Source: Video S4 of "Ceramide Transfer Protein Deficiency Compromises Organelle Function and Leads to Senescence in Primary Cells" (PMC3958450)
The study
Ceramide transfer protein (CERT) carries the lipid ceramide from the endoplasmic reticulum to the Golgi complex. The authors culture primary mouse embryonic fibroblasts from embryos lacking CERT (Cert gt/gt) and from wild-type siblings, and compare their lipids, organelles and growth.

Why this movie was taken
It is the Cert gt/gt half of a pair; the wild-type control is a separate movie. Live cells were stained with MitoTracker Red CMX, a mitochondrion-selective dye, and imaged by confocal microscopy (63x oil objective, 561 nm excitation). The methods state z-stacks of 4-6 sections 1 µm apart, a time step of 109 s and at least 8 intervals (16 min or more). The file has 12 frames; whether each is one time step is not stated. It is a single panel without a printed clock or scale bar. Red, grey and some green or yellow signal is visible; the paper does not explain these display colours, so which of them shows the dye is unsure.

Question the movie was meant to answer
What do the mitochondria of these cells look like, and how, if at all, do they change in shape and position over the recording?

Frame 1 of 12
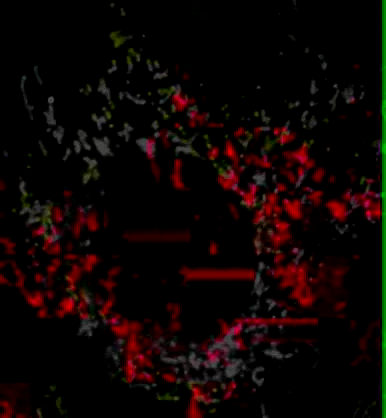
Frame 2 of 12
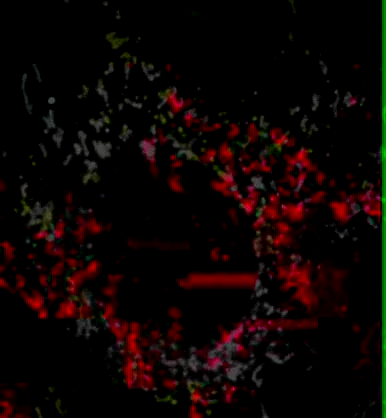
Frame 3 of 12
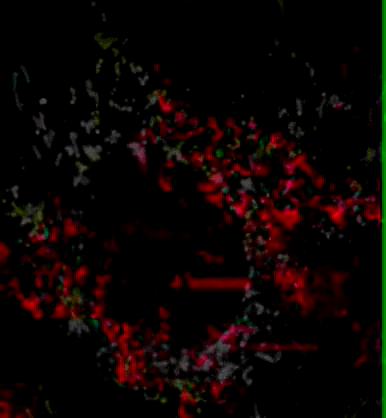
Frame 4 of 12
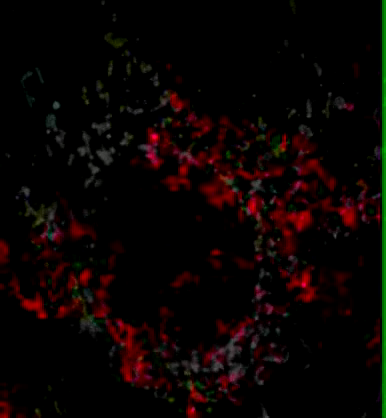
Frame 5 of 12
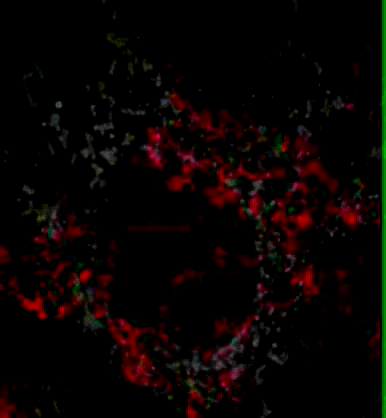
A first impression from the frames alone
A round body stays bright and may enlarge while its neighbours fade. Seen: a small compact dot parts from a rod at frame 2 and remains one of the most conspicuous objects on its flank through frame 12, while the rod becomes plump and pale and the threads nearly vanish. Known: fission can yield unequal daughters; dye can also collect in lysosomes, lipid droplets or compact dead organelles. Inference: uniform bleaching does not easily explain the contrast, though a thick compact object survives fading and compression better. It could be a spheroid mitochondrion, a mitophagic body or a lipid-rich compartment, the last of interest where ceramide transport is blocked.

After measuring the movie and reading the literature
A round body outlasts and outgrows its fading neighbours
In one ceramide-transfer-deficient mouse cell, one tiny round body at the tip of a mitochondrion comes apart from it, stays at full display brightness and gets slightly larger while most mitochondria around it fade; what it is, and why, cannot be told from this dye alone.

What cannot be tested comes first. The movie has no organelle marker, no z-stack and no usable control: the same tracker finds no usable objects in the wild-type movie, whose mitochondria form a saturated net. All claims concern one body in one cell.

For that body the first reader was right. It touches the tip of a rod-shaped mitochondrion in frame 1, is separated by a clear gap in frame 2, and is among the brightest objects to frame 12. Meanwhile the cell's non-red signal falls to 44%, its flank to 31%, the rod from a mean of 44 to 17, and the threads almost vanish. The rod shortens and plumps before paling.

The suggested enlargement is also present in the displayed pixels: half-level area 32 to 44 px and radius 3.22 to 3.77 px, persisting when only post-separation frames are used. The body grows and holds brightness in 9 of 9 tracker settings. Bleaching alone would shrink it.

Several results narrow the claim. The body sits at the display ceiling, so 'stays bright' means 'stays above the ceiling'. Most round objects did not share the behaviour: 13 of 17 in one run, with median area falling to 0.57. Better brightness retention by round objects reached p<0.05 in only 4 of 9 settings. Dot C kept its size and dot B, leaving the same rod, did not grow or brighten steadily. The flank loses a little sharpness (0.30 to 0.26) and the cell edge fades most, so a change in focus or height remains a serious rival, although the body itself stays sharp.

The contact in frame 1 does not prove fission, because the neck is already dim (27 against 88). My preferred reading, under even odds, is a dense spherical mitochondrion or fragment that swells slightly while thinner neighbours lose signal. Rounding of mitochondria within ten minutes, without fission, is documented in fibroblasts, as is photo-oxidative swelling. An autolysosome or mitophagic body is the main biological rival; the source's micrographs show bodies of suitable size.

The source paper's text passages and all five figures were examined. Only Fig 4A-B shows this experiment, and neither shows or plots the body. What remains new is one marker-free example of a sphere that gains displayed signal while its neighbours fade: modest interest, no link to ceramide transport shown.

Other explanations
1. Lysosome, autolysosome or mitophagic body holding dye, or autofluorescent lipofuscin of a senescent cell: about 25%. For: round dense bodies of similar size and excess autophagic vacuoles by EM, mutant cells senescent. Against: no marker; the paper's passages on lysosomes or lipofuscin returned nothing for this movie.
2. Change of focus, height or cell thickness acting on a display-saturated object: about 25%. For: fading is strongest at the edge (top 11%, near nucleus about 50%); flank sharpness falls a little, 0.30 to 0.26, while the bottom stays 0.21-0.25; some growing dots began dim (22 and 33 luma), as if entering the plane. Against: the body stays sharp in every frame and dot C keeps its size.
3. Lipid-rich compartment: about 5%. For: a homogeneous sphere by EM. Against: mitochondrial dye, no lipid stain.
4. Uniform bleaching alone: rejected for the growth, since it would shrink a thresholded disc; still likely for part of the neighbours' fading.
5. Frozen codec block: rejected. The body moves about 24 px right and 21 px down with changing texture.

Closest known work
Nearest: PMC5762872 (opened): in MEFs and HeLa cells, uncoupled mitochondria shorten to globular, indented spheroids within 10 min, mostly without fission. Same: MEFs, minutes, tubule to globule (fits the rod). Differs: CCCP, protein label, no separation from a tip, no selective brightness. What is left as new is only one sphere that holds and gains displayed dye signal while its neighbours fade, in an untreated CERT-deficient cell.
PMC10691360 (opened): photo-oxidation causes fission, swelling and shortening within 120 s; HeLa, added photosensitiser.
PMC6009383 (opened, abstract only): laser on CMXRos-loaded mitochondria causes potential loss; no bright spheres described there.
PMC4247758 (opened): letter on ring- or cup-shaped mitochondrial spheroids with lysosomal markers; here no persistent lumen is resolved.
PMC11083894 (opened): CMXRos binds covalently and keeps signal after potential loss; signal drifts on repeated confocal imaging.
PMC3958450 (opened, source): mitophagy by EM in the same cells, no live sphere.
PMC13486221 (peripheral fission): search result only, not opened.

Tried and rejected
A rule that round objects resist fading: dropped. It depends on threshold (p 0.004-0.47; p<0.05 in 4 of 9 settings), and at threshold 30 the round and other objects barely differ. My earlier '4 of 5 growers are round' held only at threshold 20 (4 of 5 from start frame 3, 4 of 4 from frame 4); at threshold 30 it is 1 of 5, 1 of 6 and 3 of 6.
Genotype contrast: dropped. Wild-type tracker gave 0 tracks; counts of bright round isolated objects fluctuate in both movies. Wild-type signal falls 13% in 14 frames against 56% here, but that movie is saturated and its dose may differ.
True brightness: clipped-Gaussian amplitudes scatter 138-379, so none is claimed. Colour tints are compression chroma, so luma was used.

